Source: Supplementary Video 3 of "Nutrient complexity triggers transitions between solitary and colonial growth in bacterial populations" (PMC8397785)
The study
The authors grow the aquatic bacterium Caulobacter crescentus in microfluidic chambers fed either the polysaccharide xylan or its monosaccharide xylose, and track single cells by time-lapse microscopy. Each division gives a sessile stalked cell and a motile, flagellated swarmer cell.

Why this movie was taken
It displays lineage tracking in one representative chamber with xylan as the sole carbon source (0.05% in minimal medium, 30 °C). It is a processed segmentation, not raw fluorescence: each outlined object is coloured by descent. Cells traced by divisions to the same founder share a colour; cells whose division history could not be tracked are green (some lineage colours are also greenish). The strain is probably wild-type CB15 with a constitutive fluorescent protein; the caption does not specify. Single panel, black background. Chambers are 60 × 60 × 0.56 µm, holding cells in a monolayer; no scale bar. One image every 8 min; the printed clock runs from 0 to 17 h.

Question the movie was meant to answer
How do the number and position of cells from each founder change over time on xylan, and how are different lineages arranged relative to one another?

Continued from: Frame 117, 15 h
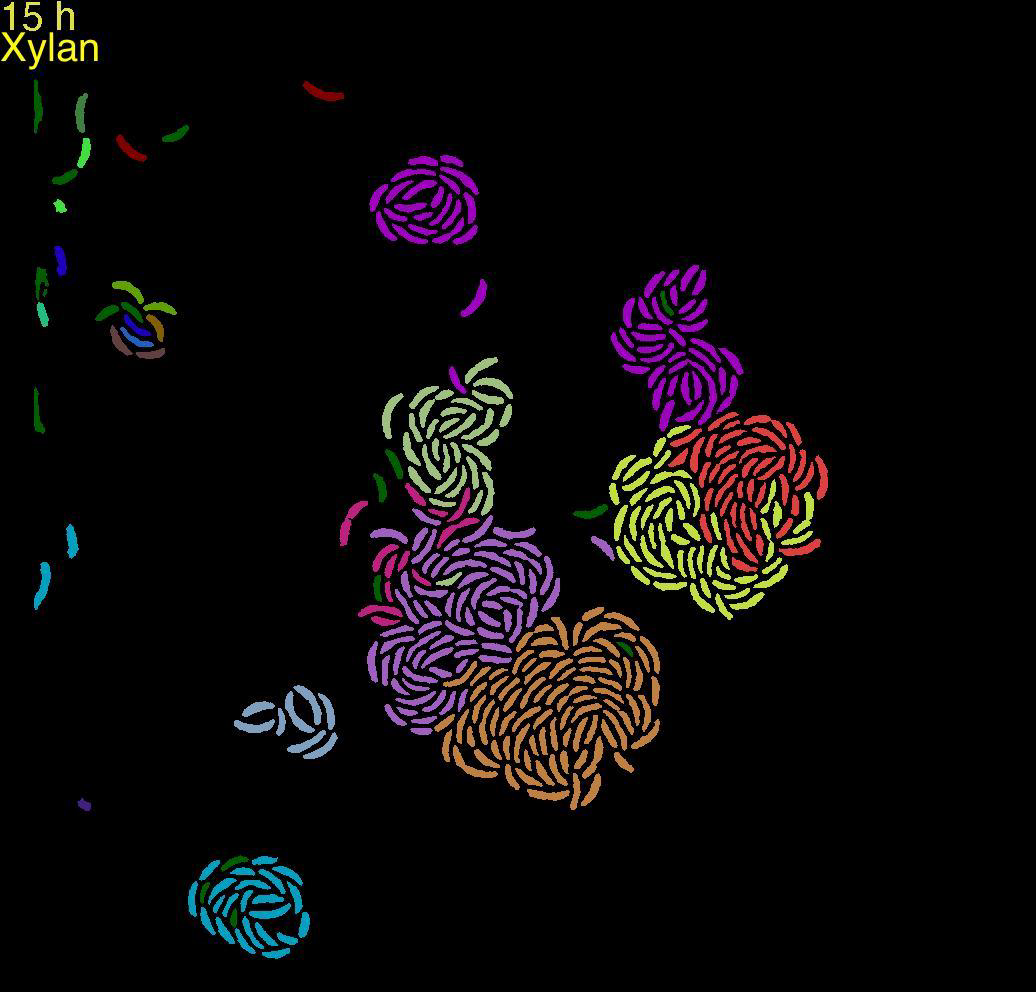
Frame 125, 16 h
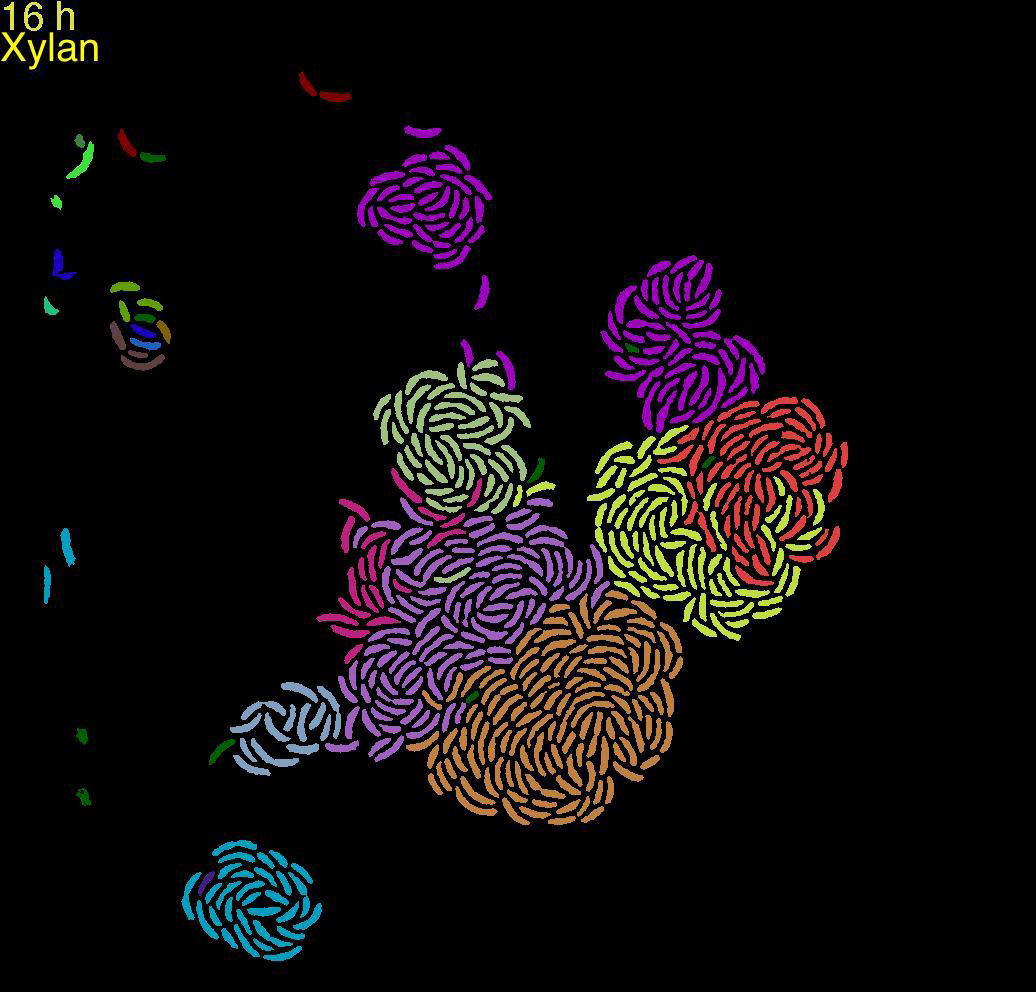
Continued division of retained daughters turns separate xylan-fed families into neighbours. The far-side group and the larger central lineages nearly close the gap between them, and the lower isolated founder's family grows from about nine to roughly fifteen cells and touches the central mass. The old borders stay coherent, so this contact is pressing rather than mingling, and growth still shows no obvious slowing.

Motile daughters probably supply the finer mixing, though labels can overstate it. The unassigned cell resting against the far-side group is back beside the central lineages 8 min later. Soon afterwards a cell with a far-side label appears in mid-gap, lodges between two central lineages and stays. It is probably that same wanderer, last seen by the pale lineage before it crossed, so this need not be a far-side invader. The newcomer below the uppermost group divides again; its sister leaves, and a like-labelled cell appears at once on the pale lineage, where no cell had been, suggesting short-range resettlement. The foreign label inside the lowest group jumps there from a distant fragment, so it is not an invader.

Two lone cells near the crowded side divide and have apparent daughters alongside at the end, too briefly to count as retained; the cluster there gains little.

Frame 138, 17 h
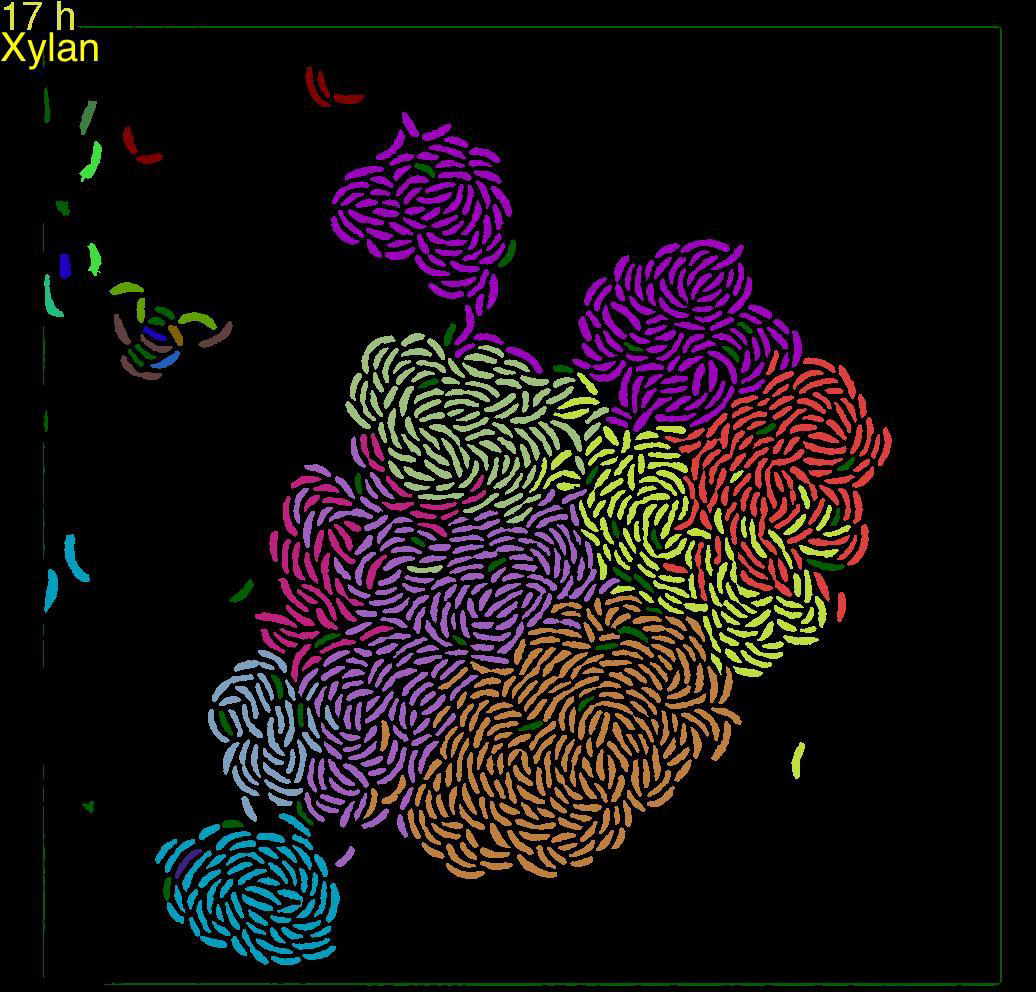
Retained daughters keep dividing on xylan until separate families fuse into one almost continuous monolayer. The far-side lineages meet the larger central patch first, then the pale lineage joins that contact. The lower isolated founder's family roughly doubles, and by the end the lowest group reaches it. Patches hemmed in on several sides still enlarge, but they now seem to lag: the four largest packed families need about 2.7 h to double in cell number, against roughly 2.2 h in the previous interval, while the smaller or more peripheral families hold near 2 h. Limited sugar, oxygen or space could explain this, but segmentation also worsens in dense packing.

Lineages remain mostly coherent sectors. Borders interlock where dividing cells push small fingers or single cells into a neighbour, as a few lower-central cells do. Unassigned cells inside patches increase, but most are probably tracking losses, as is the chamber-edge outline.

Dispersal continues: a cell with a far-side label appears beyond that group, moves farther into empty space, then stops, probably a swarmer resettling. Like-labelled cells now bridge the uppermost group to the pale lineage. The crowded-side cluster gains only a few cells and spreads apart, so local retention, with occasional short-range resettlement, dominates the final arrangement.

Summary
*Caulobacter* divides on xylan, which it must generally cut outside the cell before importing the sugars. Each division makes a stalked cell that can stay and a swarmer that can leave, so the balance between the two shapes the population.

From 0 to about 4 h, roughly twenty scattered objects grow and divide, but many daughters leave, so numbers rise slowly. By 4 h some founders keep both daughters. Between 7 and 11 h kept daughters divide in place, and one lower-central family goes from two cells at 4 h to around twenty-five at 11 h. The population outside the sparse side then doubles about every 2 h until 16 h; over the last hour or two the most enclosed families seem to slow, to about 2.7 h. From 13 h neighbouring families press together, and by 17 h most form one nearly continuous monolayer, while the side that was most populated at the start stays sparse. Holdfasts may anchor cells, but they are probably not essential for clustering: in the study's companion movie NA1000, a strain without holdfast (PMC5362036), still forms patches on xylan. Sharing of xylan products is plausible but never visible.

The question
The movie answers this partly. Positions are clear: founders are scattered at 0 and 4 h, form separate patches at 11 h, touch at 15 h, and are mostly coherent sectors with interlocked borders at 17 h. Mixing comes from adjacent founders growing together (the far-side pair) and from short-range resettlement. Numbers are very unequal: some labelled families reach well over a hundred cells, while several along the sparse side end with only a few.

Labels are less secure than they look, because wandering daughters swap them. The lowest group, labelled as kin of a side cell, was founded by a daughter of the lower isolated founder. The distant group sharing the uppermost founder's label probably descends from the central founder, whose pale patch in turn probably includes the uppermost founder's daughter. Early resettlement therefore mixed kin more than the final sectors suggest. This chamber alone cannot show that the polymer causes clustering, but in the study's companion xylose chamber attached cells also divide and only a handful are ever present through 17 h.

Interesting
1. The lower isolated founder sheds its daughters for hours, then keeps them (two cells at 11 h, about nine at 15 h). At least one shed daughter, probably two, settled nearby. Daughters may stop leaving as local sugar rises, or settle by chance. The change is clear; the cause is a guess. A companion movie speaks against high sugar alone holding cells: about an hour after a xylan-grown patch is switched to xylose, many cells stream off. Test with flagellum mutants and by measuring local xylose and oligomers.

2. Families on the sparse side divide yet barely accumulate. If that side opens to the feeding channel, flow may remove swarmers or breakdown products. I'm moderately sure of the pattern, though segmentation is poor there; companion xylan chambers likewise show few cells along one edge and patches deeper in. Test by changing the flow rate and tracking raw images.

3. Packed cells nest in curved arcs and whorls, as in the lowest group and the far-side families at 15–17 h. Cell curvature may guide packing and keep borders coherent; confinement alone could also do it. I'm confident of the arrangement, not of its role. Test by comparing straight crescentin mutants in the same chambers, measuring alignment and lineage mixing.

